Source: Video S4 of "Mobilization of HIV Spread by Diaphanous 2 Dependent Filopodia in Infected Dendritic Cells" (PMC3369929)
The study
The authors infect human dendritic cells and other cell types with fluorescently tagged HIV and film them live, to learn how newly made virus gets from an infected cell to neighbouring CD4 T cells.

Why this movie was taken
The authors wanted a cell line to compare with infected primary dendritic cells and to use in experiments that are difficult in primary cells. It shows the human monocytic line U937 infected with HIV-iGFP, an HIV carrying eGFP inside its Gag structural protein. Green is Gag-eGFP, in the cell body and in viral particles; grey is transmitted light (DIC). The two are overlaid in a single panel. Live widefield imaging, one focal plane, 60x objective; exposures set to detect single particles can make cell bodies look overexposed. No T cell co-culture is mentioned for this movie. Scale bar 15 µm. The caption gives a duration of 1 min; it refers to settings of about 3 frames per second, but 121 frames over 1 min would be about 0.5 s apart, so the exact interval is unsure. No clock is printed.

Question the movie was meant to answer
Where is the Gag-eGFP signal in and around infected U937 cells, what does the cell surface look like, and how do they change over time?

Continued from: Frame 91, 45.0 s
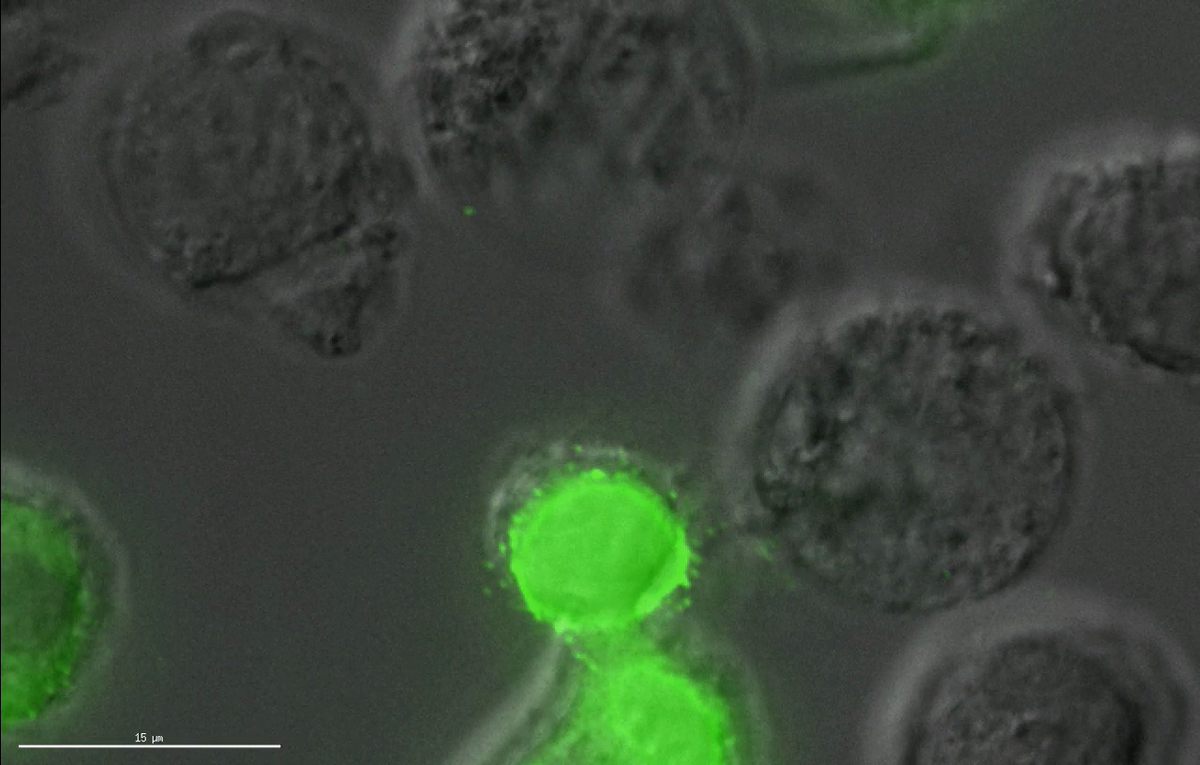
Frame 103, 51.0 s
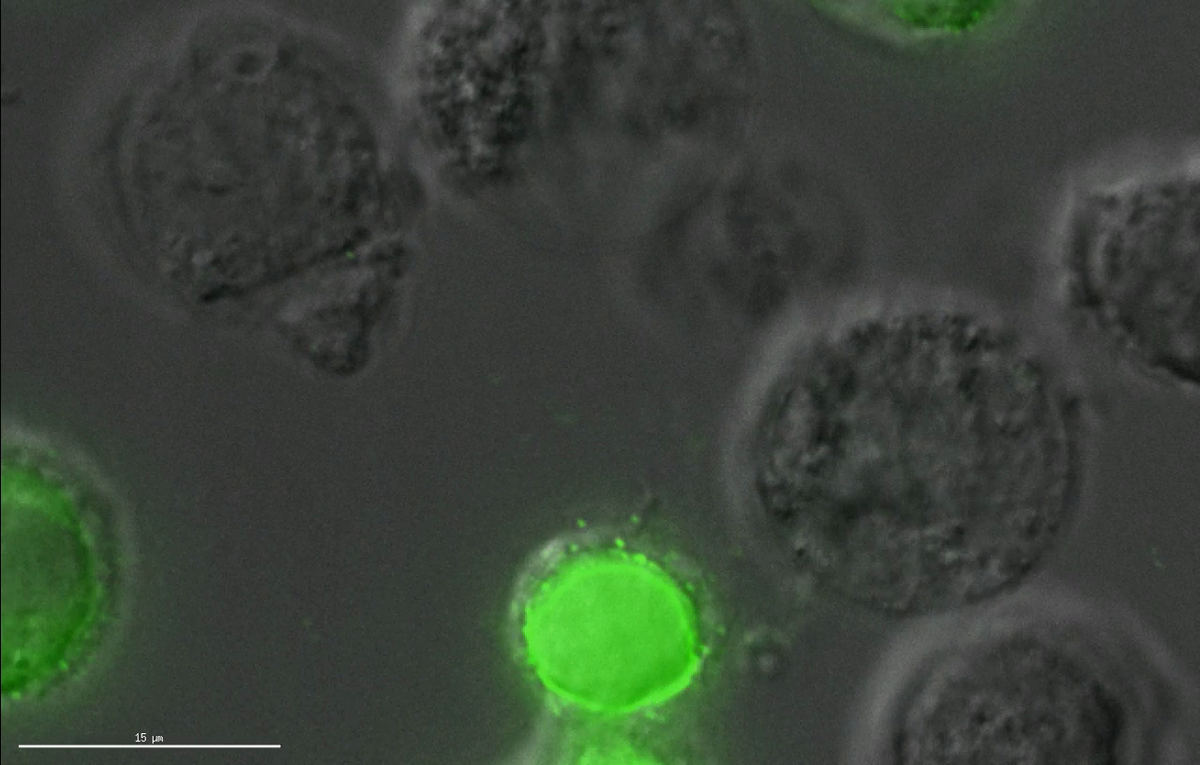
The coupled infected pair is carried another 5 µm or so in stop-start fashion: about 1.5 µm in the first second, little until 49 s, then nearly 3 µm. The junction stays bridged as the main cell slides largely out of view. The infected edge cell moves the opposite way by about 3 µm until 49.5 s, then starts back, and the large Gag-negative neighbour stays put, fitting uneven flow past loosely held cells. By 51 s a bright Gag-positive rim runs across the body's junction-facing side above a dim bridge, again favouring a membrane boundary without proving one.

Puncta stay outside the core throughout. Two stand about 2 µm off its top, one of them beside a fine process with little Gag signal, probably on folds or projections.

The filmy, Gag-speckled material passes the stationary neighbour with the body, then dims beside a small round structure. Attachment to that neighbour is now unlikely; a tether to the body or debris in the same flow fits better.

The upper infected cell's veil folds at its base by 48 s, then swings back and by 51 s lies along the cell's rounded margin as a thin, Gag-poor flap. Bending by drag could do this, as could active folding; it is not simply lost from focus.

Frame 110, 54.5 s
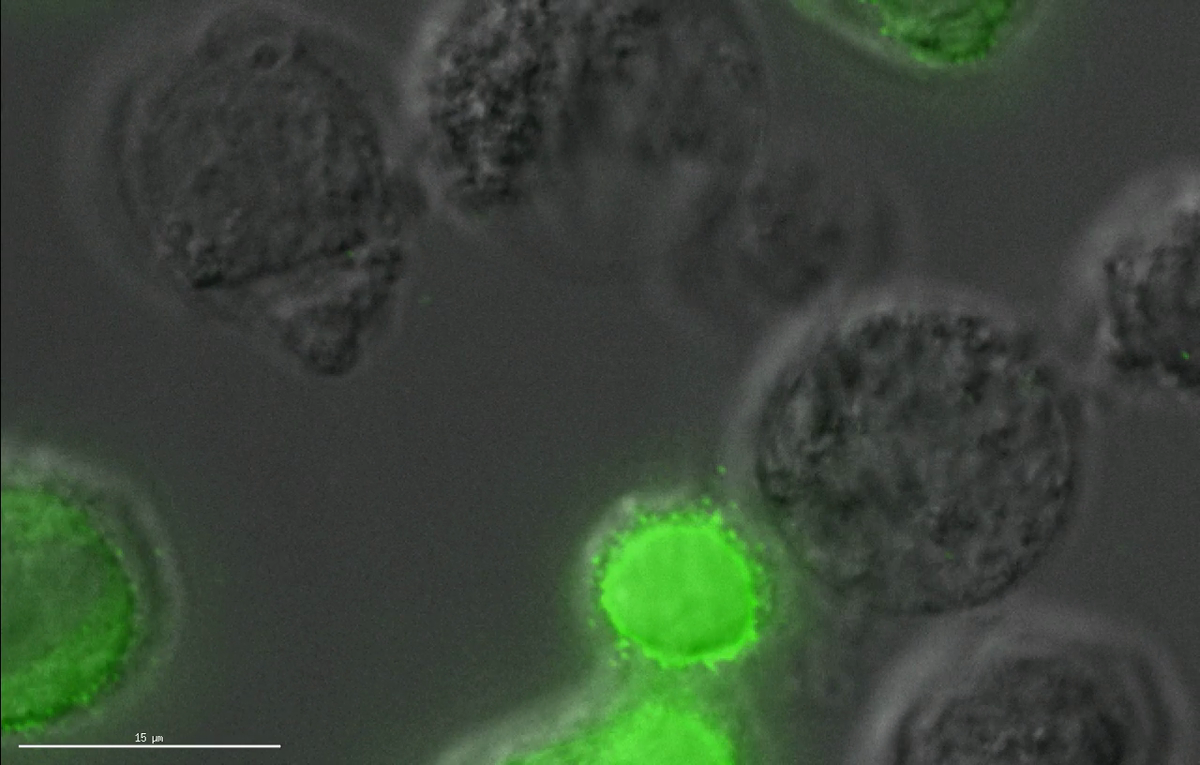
The rounded, Gag-filled body and its main cell are carried back into view as a coupled pair. The body moves about 4.5 µm toward the large Gag-negative neighbour, roughly 3 µm of it after 53 s. That neighbour stays put while the infected edge cell shifts in a different direction, again fitting uneven flow. The gap narrows, but contact and transfer are not shown.

The body's core narrows from about 10 to 9 µm as Gag puncta and short spikes become sharp around most of its rim, including the junction side, so tilt or refocusing is likely. Two outlying puncta travel with the body until 53.5 s, then only one remains visible. It stands nearly 3 µm out, up from about 2 µm, and the fine process beside it has faded. It is probably tethered on a flexible projection, since a free particle should scatter. The main cell returns with a rounded apex behind a dim bridge, leaving continuity open.

One faint punctum keeps its place in the cleft of an upper Gag-negative cell, suggesting attachment; others appear only briefly in the medium.

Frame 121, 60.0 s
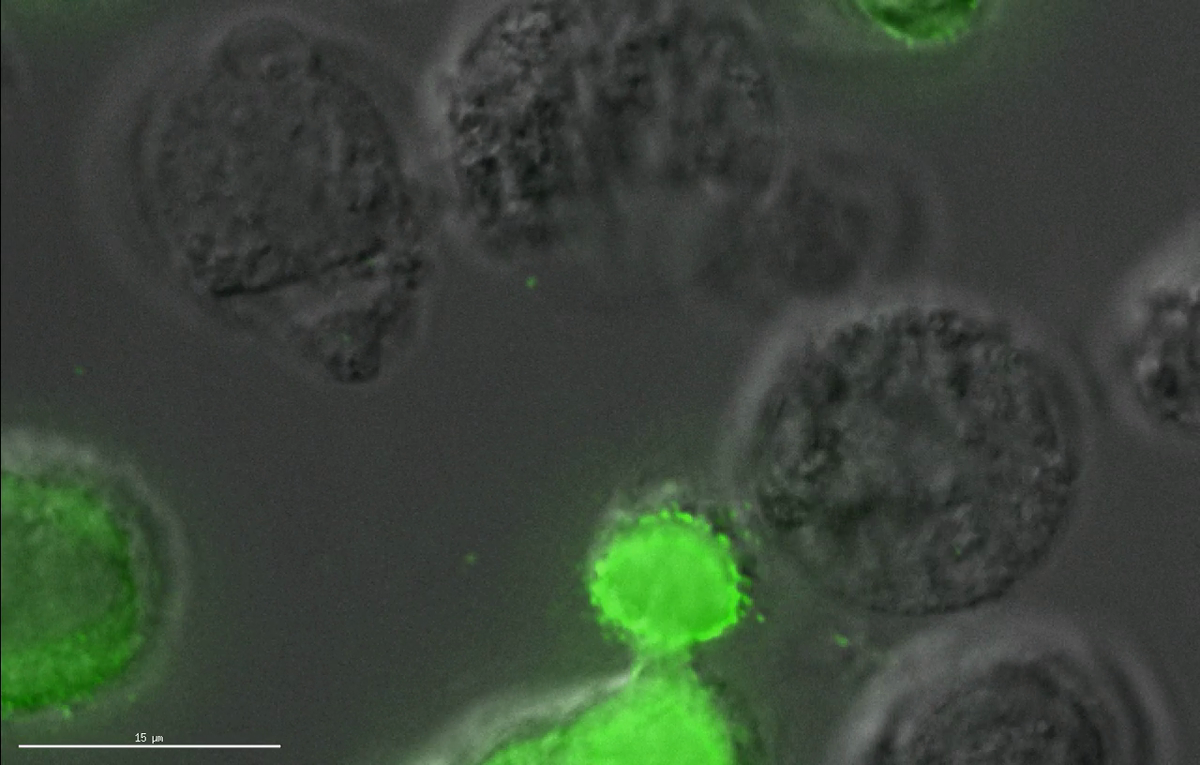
The rounded, Gag-filled body is carried up against the large Gag-negative neighbour and then away again, and its puncta leave with it. It moves about 3.5 µm by 58 s, bringing its core within a micron or so of the neighbour's edge from about 57 to 59 s, so the particle-studded fringe touches or overlaps that edge in this view. It then returns about 3 µm in two seconds, reopening the gap, while the neighbour barely moves. Such brief apposition by drift does not show adhesion.

At least one Gag punctum at the interface shifts about 1.5 µm forward and back with the body between 57 and 59 s, instead of staying with the neighbour; a second recedes with the body by 60 s. Both are therefore probably held on the infected surface, and no transfer is seen. The outlying punctum at 54.5 s is lost by 55.5 s, perhaps out of focus; its loss does not count against a tether. Other puncta appear 2–4 µm off the body at 57 and 59 s, and several lie in the medium at 60 s, probably free virus or debris.

The main cell's apex draws into a Gag-positive neck about 3 µm wide, sharply outlined by 60 s, so the link is physical, but shared cytoplasm remains unproven. The Gag-poor, ruffled fringe is thin while the body advances and widens on the trailing side after reversal, as drag on flexible folds would produce, although tilt could too.

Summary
Gag is made in the cytosol and assembles into particles at the plasma membrane. In the central U937 cell, Gag-eGFP fills the cytoplasm around two dimmer, probably nuclear, areas from the start. A rounded, Gag-filled body stays linked to it throughout. Gag puncta surround this body, many standing 1–2 µm outside its core, probably on folds or fine projections. A ruffled, mostly Gag-poor fringe extends beyond the core and changes shape within seconds (clear at 34, 45 and 60 s). Thin Gag-poor processes reach out at times, one crossing most of the gap to a Gag-negative neighbour at 18–18.5 s.

The core's apparent width varies between about 7 and 10 µm, and the junction alternates between a dim bridge (15, 34 s) and a bright neck (26.5, 60 s). Tilt and focus explain this better than growth or scission. The pair shifts in steps, including about 5 µm by 45 s and reversals at about 51.5 and 58 s, while neighbours move differently or stay put, fitting uneven fluid drift. At about 57–59 s the body's fringe lies against the edge of a Gag-negative neighbour, then separates, and the puncta that could be followed leave with the body. Specks in the medium could be free virus or debris. No budding, release or transfer was seen.

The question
The movie answers this partly. Location is clear at the scale of whole cells: Gag-eGFP lies throughout the cytoplasm, in puncta at and just outside the surface (0, 15, 45, 60 s), and in occasional specks in the medium (34, 60 s). The surface is ruffled, with folds, veils and fine processes, some with little Gag. Puncta travel with the cell and shift relative to one another over seconds, but one focal plane cannot separate their own movement from tilt or drift. Two outlying puncta follow the body from 51 to 53.5 s, and one to 54.5 s, which favours a physical attachment over free particles. Bright cytosolic Gag could hide internal virus-filled compartments, so their absence is not shown. Nor does a punctum alone reveal whether a particle is budding, tethered or released.

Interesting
1. The rounded body shows no obvious Gag-poor nucleus, unlike the main and edge cells. It could be a protrusion or an anucleate fragment, but overexposure could hide a nucleus and its rim sometimes runs across the junction. Confidence is low. Confocal imaging with nuclear and membrane dyes, plus photobleaching the body to test Gag exchange, would help.

2. Gag puncta keep a 1–2 µm standoff while the fringe beneath carries little Gag, and those at the 57–59 s apposition move with the body. Virus may be assembled on, or retained by, specialised projections. In infected dendritic cells, Diaph2-dependent filopodia carrying newly formed virions have been described [PMC4652184], and in T cells lacking viral Vpu, tetherin links budded virions to the plasma membrane [PMC2816691]. Uninfected dendritic cells filmed in the same study also have folds and short filopodia, so projections alone do not show an effect of infection. Confidence is moderate for surface association and low for mechanism. Membrane and actin labelling with correlative electron microscopy would separate attached buds from tethered virions; tetherin or Diaph2 depletion would test the two mechanisms.

3. The main cell's two Gag-poor areas could be lobes of one nucleus, two nuclei after failed division, or nuclei joined by Env-driven fusion. Confidence in the number of nuclei is low. DNA staining, mixed-colour cells and a fusion inhibitor would distinguish these.

